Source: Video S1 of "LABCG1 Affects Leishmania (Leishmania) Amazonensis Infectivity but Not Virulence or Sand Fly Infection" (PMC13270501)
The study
The authors use CRISPR-Cas9 to knock out the ABC transporter gene LABCG1 in the PH8 strain of L. amazonensis, and compare wild type (WT), the Cas9-expressing parental line, the knockout (KO) and an add-back line (AB) in culture, macrophages, mice and the sand fly vector.

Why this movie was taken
It belongs to the sand fly experiment. Female Lutzomyia longipalpis were fed, through a chick membrane, rabbit blood containing promastigotes of one line (5 million per mL). Midguts were dissected in PBS on day 7 and filmed by phase contrast at 400x. The movie shows the anterior midgut of an infected fly, in a single panel. There is one movie per line; which line this is is not labelled (WT if the order follows the figure, but this is unsure). No fluorescent marker is used. The scale bar reads 200 pixels, with no physical length; no clock is printed and the frame interval is not given.

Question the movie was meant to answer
What does the infection in the anterior midgut look like for this parasite line, and how does it compare with the other lines?

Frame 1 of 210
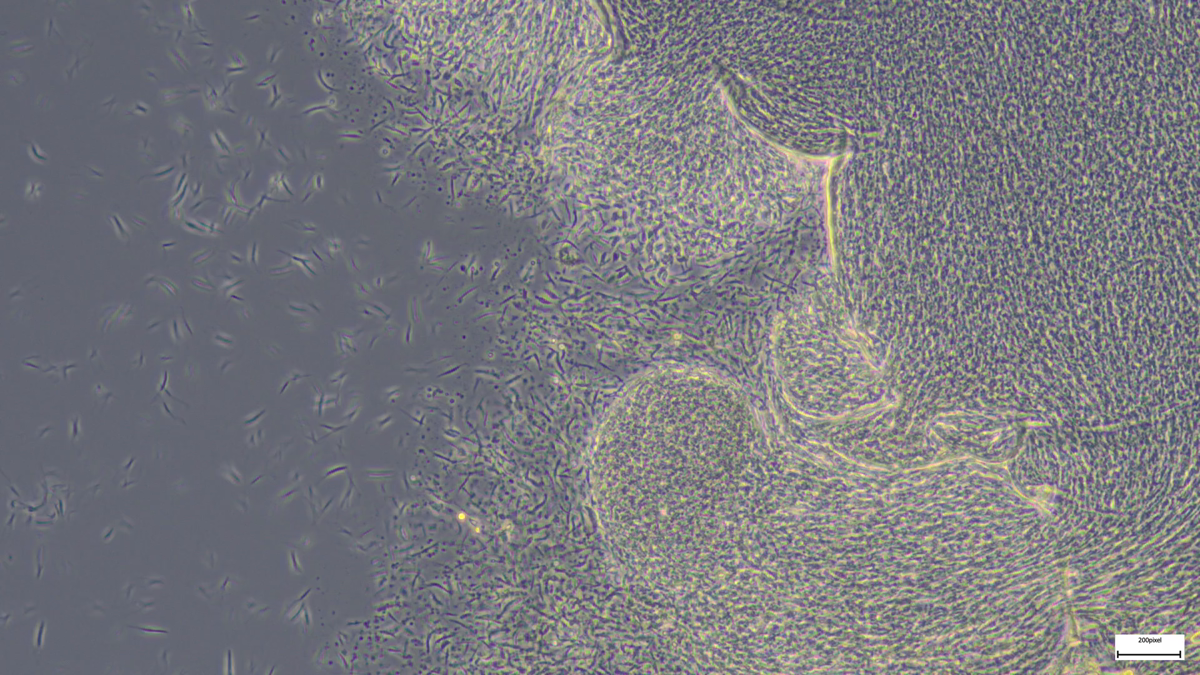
The system is the foregut-ward half of a sand fly midgut, colonised by *Leishmania* promastigotes, the flagellated insect stage. In permissive flies, promastigotes multiply in the blood meal, escape as it is digested and voided, and move forward toward the stomodeal valve. There, leptomonads divide and secrete a proteophosphoglycan gel that plugs the gut, and some cells mature into infective metacyclics, ready for the next bite. Work in *L. major* ties LABCG1 and its relative LABCG2 to phospholipid handling, metacyclic development and virulence, so the experiment asks whether parasites lacking LABCG1 can still complete this forward colonisation. One movie of an unlabelled line cannot answer that alone.

On day 7 this gut carries a very heavy infection: slender parasites are packed almost edge to edge and lie parallel in broad, curving streams, as crowded elongated cells tend to do. The stippled rounded lobe is probably a dense parasite mass, with many cells seen end-on, perhaps held in gel or bulging gut wall; phase contrast cannot separate these. Looser, randomly oriented promastigotes fringe the mass and thin out into the surrounding fluid, probably spilled by dissection. So this line reached and filled the anterior gut, but one still frame cannot show motility or identify metacyclics.

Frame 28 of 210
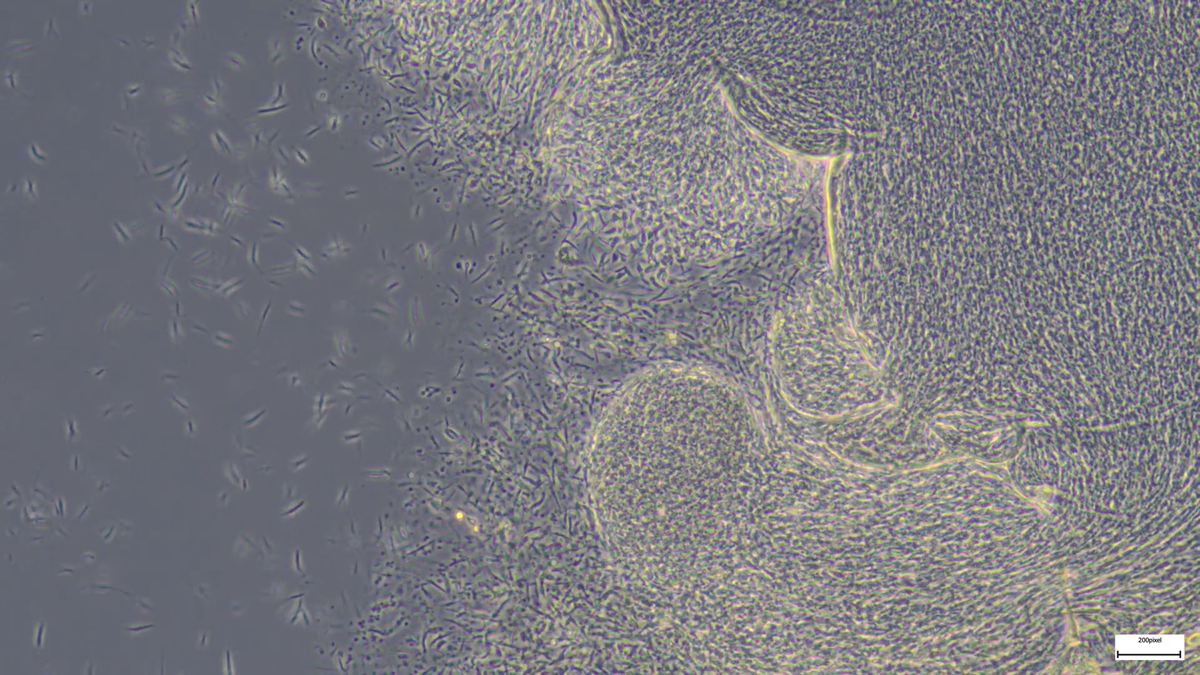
The promastigotes are alive and swimming. In the fluid beside the parasite mass, many single cells appear, vanish or turn up elsewhere between closely spaced frames, while small granules and some neighbouring parasites hardly shift. A current would carry all of these together, so the movement is most likely driven by each cell's own flagellum. In *Leishmania* generally, a symmetric tip-to-base beat drives forward swimming and an asymmetric base-to-tip beat rotates the cell [PMC7595685]. Several single cells and small clusters stay in place, perhaps stuck to glass or to one another, or held in residual gel.

The packed parasites barely change places with one another, yet the mass as a whole is already creeping outward. The fringe between the lobes advances by about a quarter of a body length and the round lobe by about a tenth, while the bright upright ridge behind them, probably a fold or edge of gut wall, stays fixed. Stage movement would shift the ridge too. In other work, cells in an intact gel plug look immobile and regain motility as the gel dissolves in medium [PMC2675784], which would fit this contrast, although gel is not visible here. Swimming alone does not identify metacyclics.

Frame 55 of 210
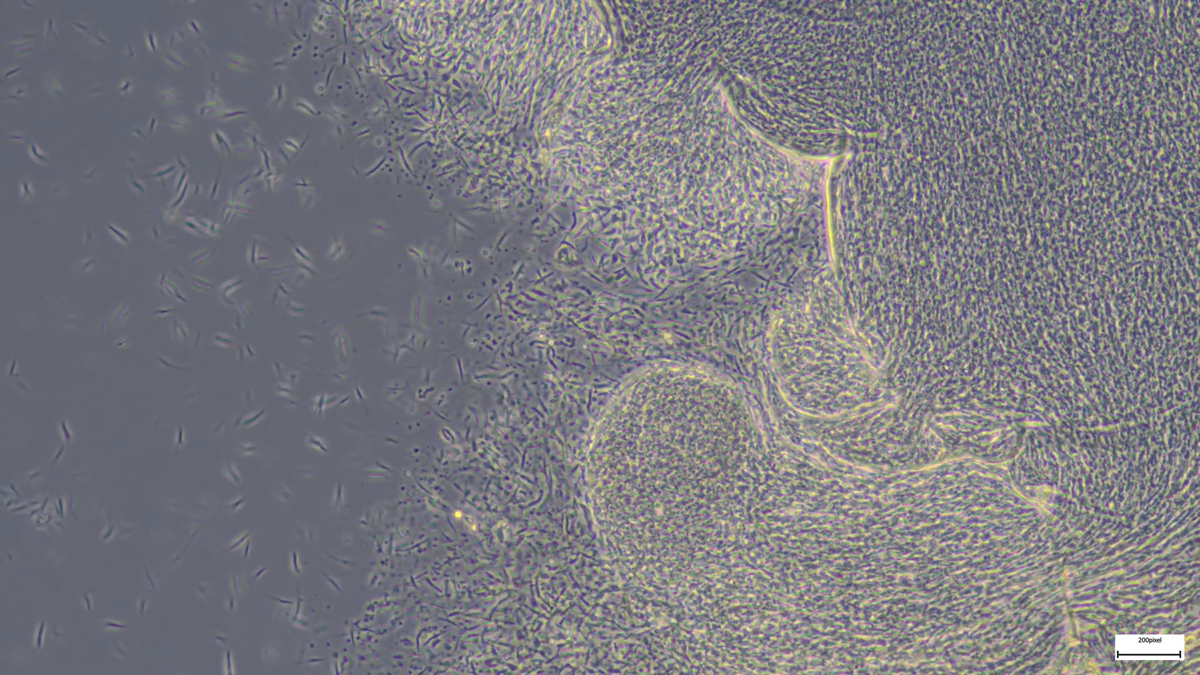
The promastigotes outside the mass move at very different rates. Some change place or drop out of focus within a few frames, which fits continued flagellar swimming. At least two others travel steadily away from the mass, covering one and a half to two body lengths over the interval, and one first swings from oblique to nearly level. That cell then moves along its own long axis, and both go many times farther than the small granules near them, which shift only slightly. Slow swimming therefore explains them better than passive drift, although flow could differ with depth. Other cells nearby stay put, probably stuck to the glass or held by residual gel.

The packed parasites keep their arrangement, but the mass goes on creeping outward. The fringe between the lobes advances by about another quarter of a body length and the round lobe by about a tenth, while the upright ridge behind them stays fixed. The mass therefore moves as a cohesive body rather than scattering or visibly shedding cells in bulk, consistent with crowding or a cohesive gel, though the gel itself is not visible.

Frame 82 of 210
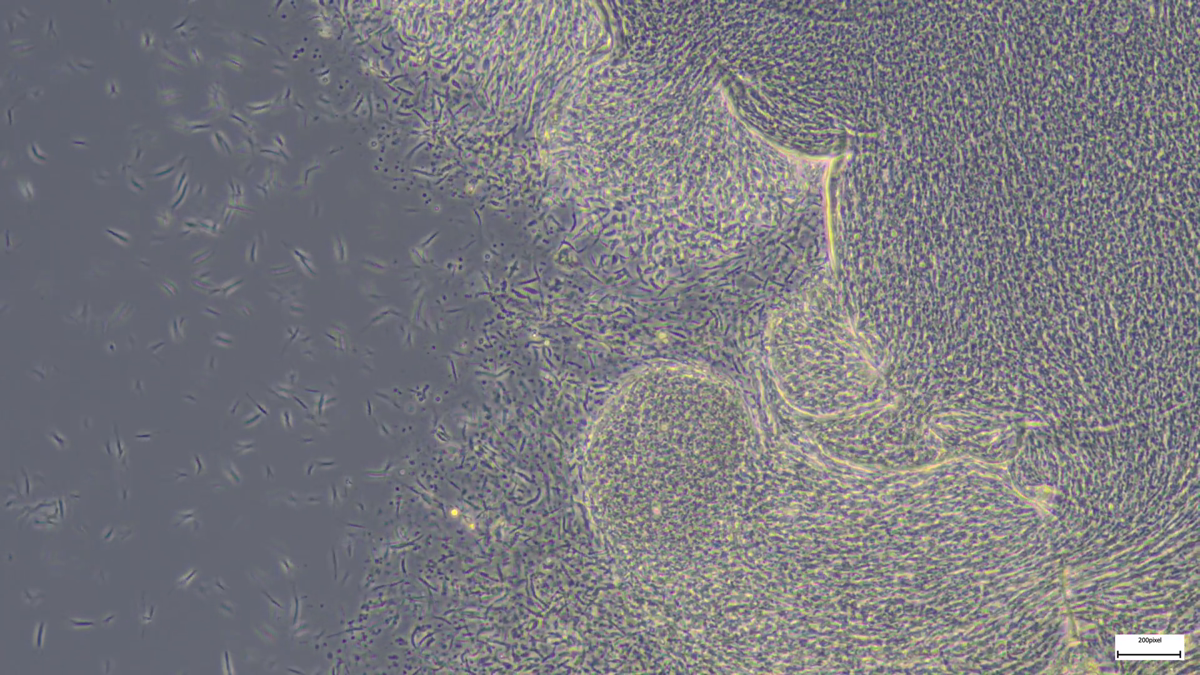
The promastigotes in the fluid remain a mixture of mobile and held cells, and one swims toward the mass. It covers about two body lengths in some twenty frames along its own axis, with a thin filament, probably the flagellum, pointing ahead, as expected when the flagellum pulls the body. At least one other cell creeps outward over a similar distance. Opposite directions at similar speeds do not fit one uniform current, so both are more likely slow swimmers.

Another cell swings from oblique to nearly upright without travelling, while a close neighbour keeps its position and angle. A uniform weak flow would not readily turn one and spare the other, so the pivoting cell is probably anchored at one end and turned by its own flagellum, although rolling or chance contact could also turn it.

The packed parasites keep their arrangement while the fringe advances by another quarter of a body length and the round lobe by about a tenth, past a fixed ridge. Swimming at the edge is not dissolving the mass on this timescale, and nothing here separates metacyclics from other promastigotes or identifies the line.

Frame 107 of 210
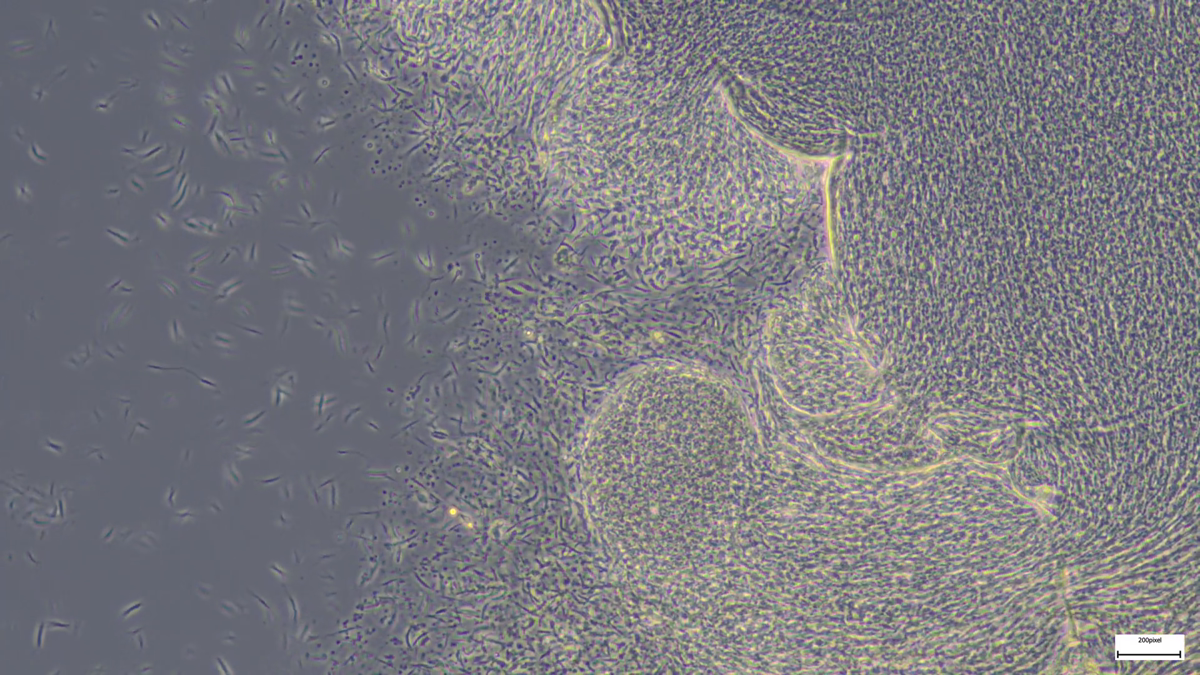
The promastigotes outside the mass keep exchanging places while a subset stays anchored. The cell swimming toward the mass continues on nearly the same straight path for more than two further body lengths, with a thin filament still at its front in several frames, so its progress is sustained and directed against the outward creep. Several slender, faint cells also enter the sparse gap beside the fringe and shift or fade within a few frames. Some crossed and V-shaped pairs hold position and geometry; they are probably stuck together or to the glass, and late longitudinal fission is possible, but no separation is seen.

One parasite has a thin, wavy outline two to three times its neighbours' length. It may be a body with its flagellum in focus, or two cells end to end, so it cannot be called a metacyclic. In the fringe, some parasites radiate from a common point, resembling the rosettes *Leishmania* forms in culture, though chance crowding could look the same.

The mass is still creeping outward, the fringe by about a quarter of a body length, without its packed cells rearranging.

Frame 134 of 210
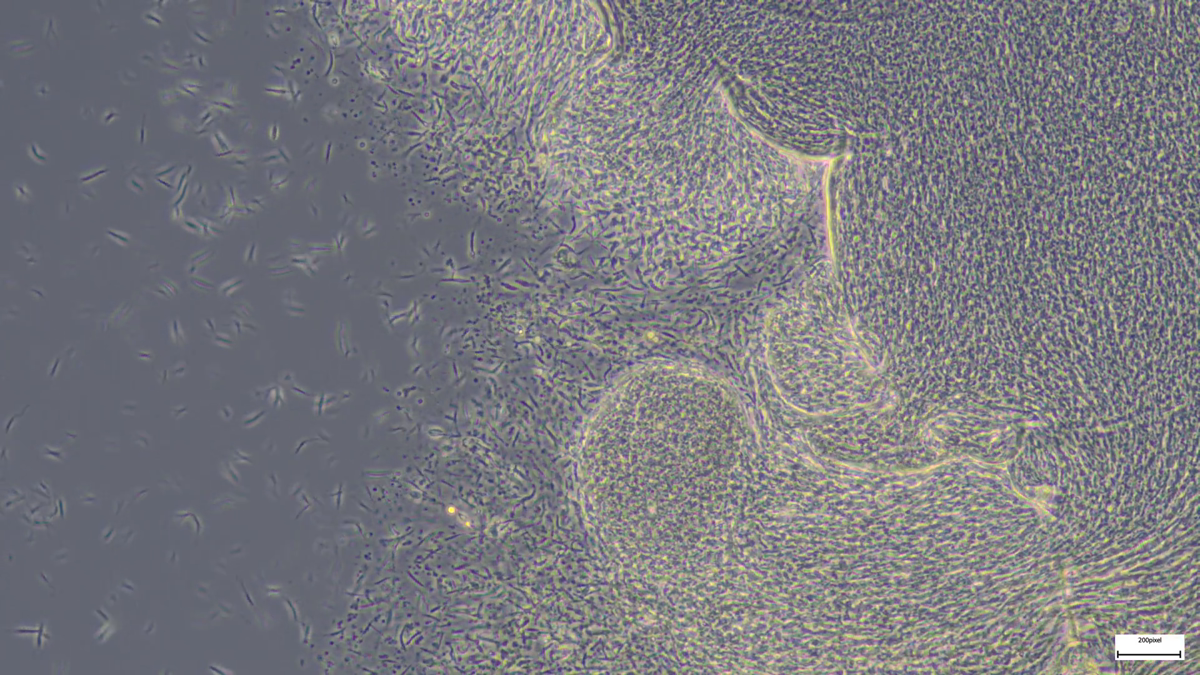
The promastigotes outside the mass go on exchanging places, and one crossed pair shows that contact between them can be temporary. Far out in the fluid, a parasite lying across an upright neighbour shifts gradually by about a body length along its own axis and ends up largely on the other side, while the neighbour moves little. This sliding fits two separate cells, probably one slow swimmer passing an anchored one, better than daughters joined in late fission.

The long, wavy outline proves to be more than one cell. Its upper part leaves within a few frames, while the lower cell stays and slowly tilts, with a thin tail at one end that is probably its flagellum. Other parasites then arrive beside it and cross, so a tight group assembles in the sparse gap from cells that were apart. By contrast, the radiating group in the fringe holds together throughout, which makes a chance meeting of free swimmers less likely and favours adhesion, gel or glass contact.

The packed mass continues its slow outward creep, by roughly an eighth of a body length at the round lobe and a quarter in the fringe between the lobes.

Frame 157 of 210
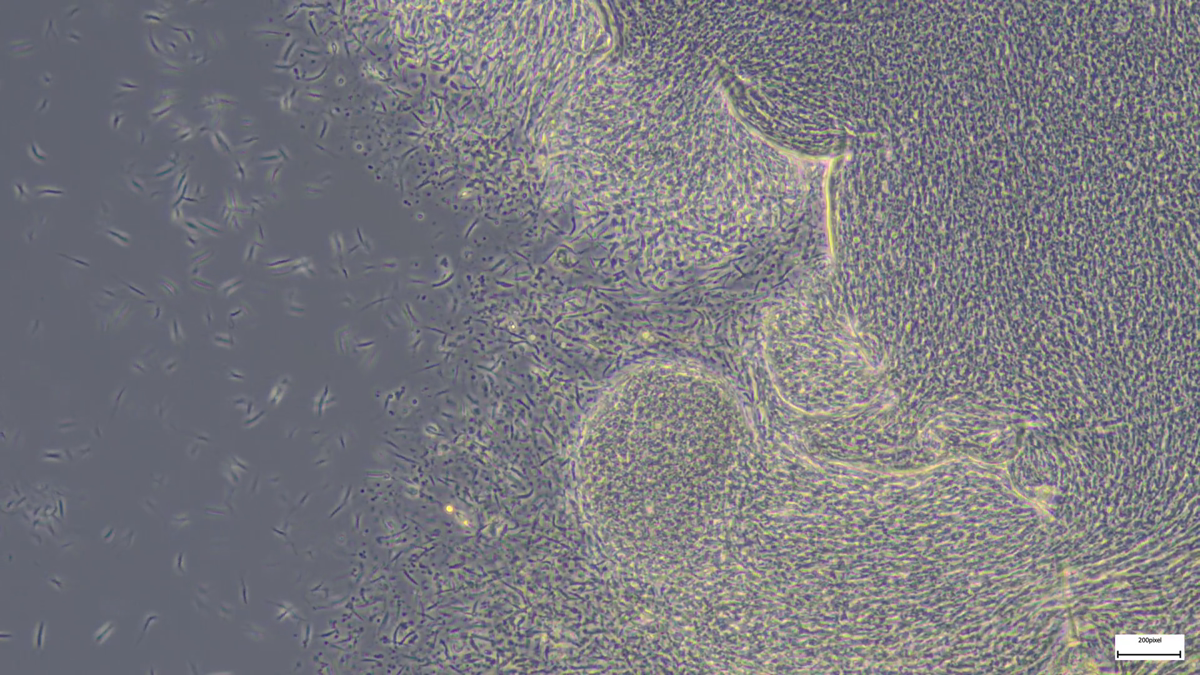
The promastigotes at the edge of the mass show both separation and bending. The tight group in the sparse gap comes apart: one cell turns and creeps outward by about a body length, while another is left nearly upright close to where it began. The group had assembled from separate arrivals, so weak adhesion or overlap in depth explains its parting without any need for fission.

Closer to the mass, a long parasite or pair lying beside a clump of granules tilts and bows into a smooth hook while shifting only about half a body length. Uniform drift would not readily do this, so a cell flexed by its own flagellum, perhaps held against the clump, is likely. A second cell lies against it for part of the interval, so sliding cells could look similar. A crossed pair further out holds its geometry, so contacts differ in how long they last.

The packed parasites keep their neighbours as the mass creeps on, the round lobe by about an eighth of a body length and the fringe by up to about 0.4, while the upright ridge stays fixed. Local motility still does not disperse the mass.

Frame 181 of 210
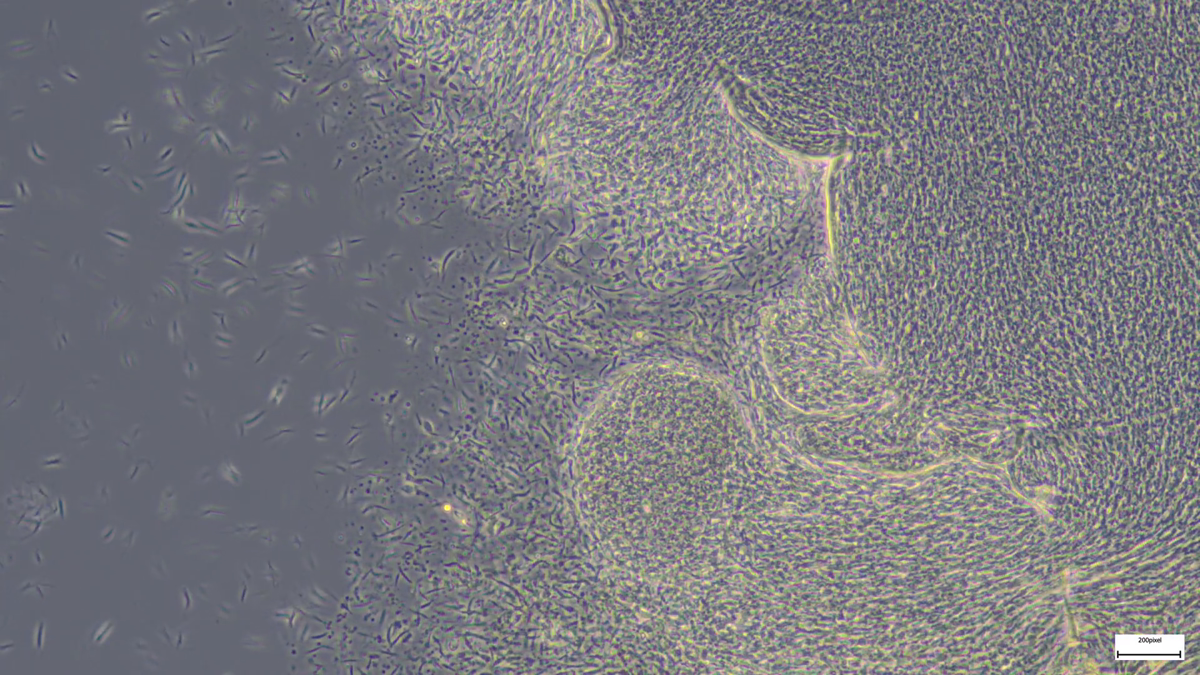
The promastigotes at the edge keep making and changing contacts as the mass creeps outward. Far from the mass, a swimmer glides along its own axis for about one and a half body lengths, leading with a thin end, up to a long-held crossed pair, and by the end lies close alongside the pair's upright member. It is still sliding when the interval closes, so this is contact on the move, not proven adhesion, and it needs no division.

The hooked parasite next to the granule clump swings steeply upright and slides past the clump by about a body length, bending as it goes. It is therefore not anchored; slow swimming along its own axis is the simplest reading, although a second cell briefly lies against it.

Granules at the mouth of the gap between the lobes shift outward by somewhat less than half a body length, and the round lobe by about an eighth, while a crossed pair further out stays fixed. Granules cannot swim, so this supports a weak local flow or slow spreading of the dissected material. The packed cells move with it and keep their neighbours.

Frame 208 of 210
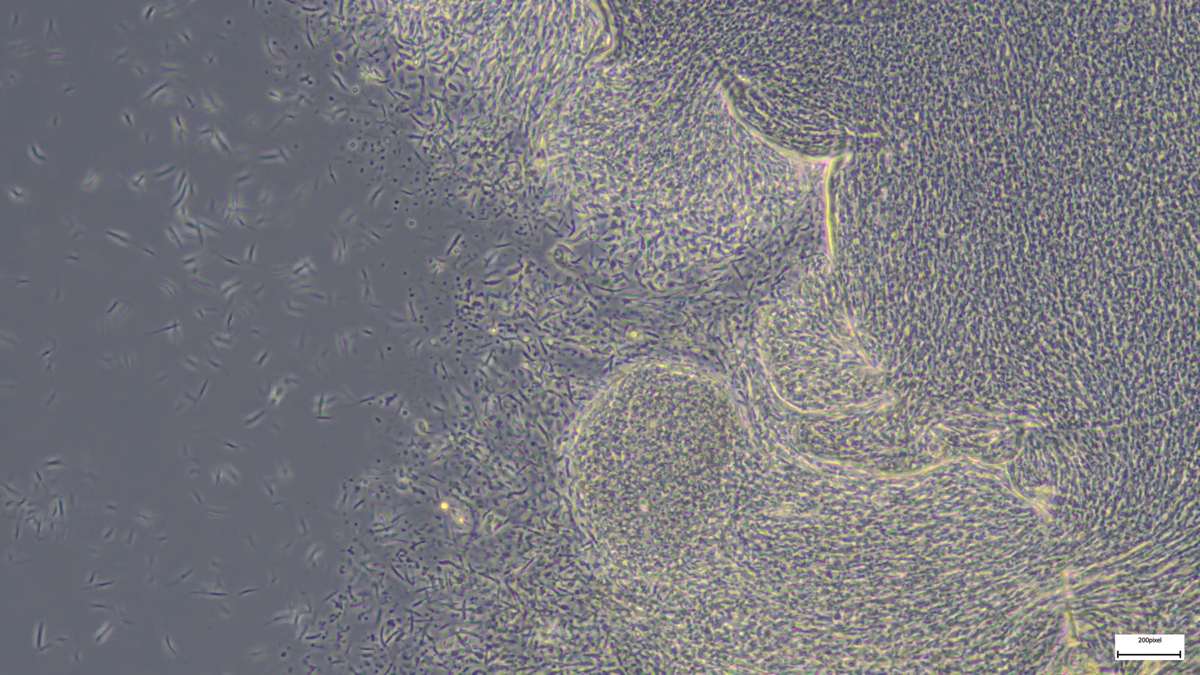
The promastigotes finish as they began: free cells exchange places around anchored ones while the packed mass stays whole but moves. The swimmer lying alongside the long-held upright parasite slides on past its base and leaves within about a dozen frames, uncovering the oblique partner that the upright cell has kept all along. Another cell then arrives at the base and stays, swinging back and forth between nearly upright and nearly level about the end that touches it. A cell tethered at one end and turned by its own beat would do this, though overlap in depth is possible. The curved parasite near the mass straightens and slides nearly a body length away from its granule clump, which fits slow swimming rather than anchorage.

Granules at the mouth of the gap between the two lobes creep outward by about half a body length, while the round lobe shifts by about an eighth and the far-out pair stays fixed. This uneven drift argues against stage movement and favours a weak local outflow or slow spreading after dissection.

Overall, the movie shows a dense, motile anterior infection whose packed mass moves out as a cohesive body. It cannot show metacyclic maturation, gel or any effect of LABCG1 without labelled lines and parasite counts.

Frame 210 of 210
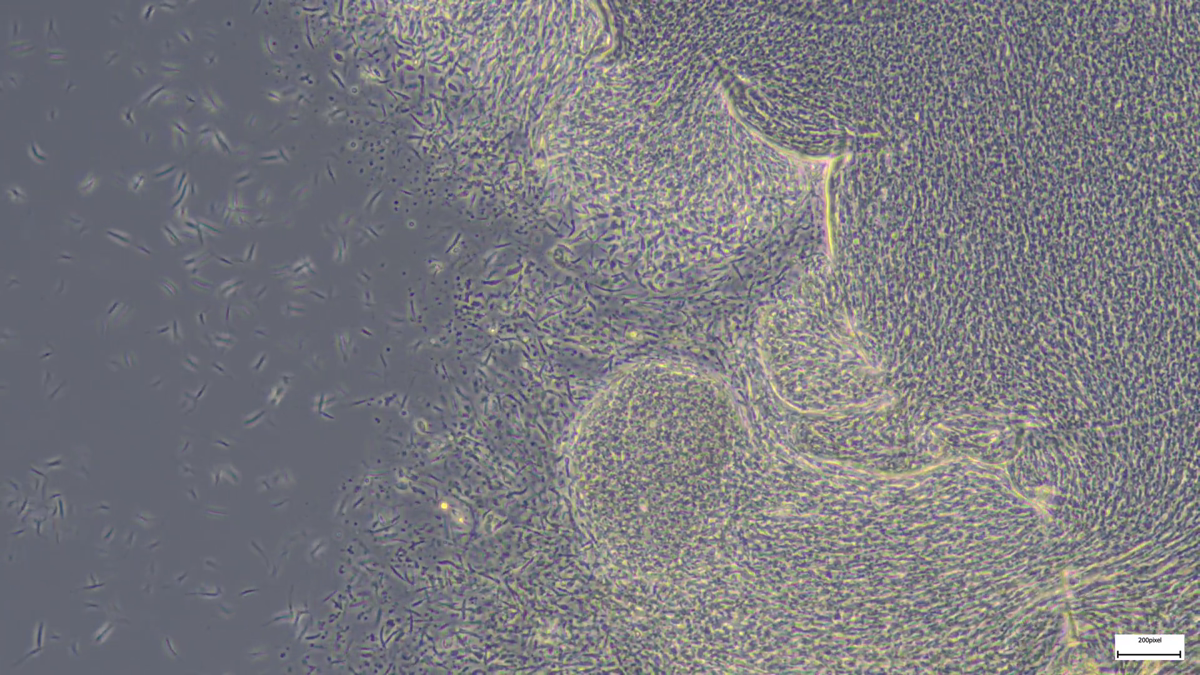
The promastigotes keep moving individually to the last frame, while the packed mass does not visibly change. The parasite lying across the base of the long-held upright cell swings progressively from nearly horizontal to clearly oblique, staying close to that base, while the upright cell hardly moves. One partner turning as the other stays put means the two are not rigidly joined. The simplest reading is a loosely attached or passing cell turned by its own flagellum, although the flagellum is not resolved and overlap in depth remains possible. In the gap nearby, an oblique slender cell comes into view at the end of a row of parasites that otherwise holds its place, as expected of a swimmer entering focus.

The packed streams, round lobe and fringe keep their outlines. The interval is too short to test the slow outward creep noted earlier, and it adds nothing on metacyclics or LABCG1.

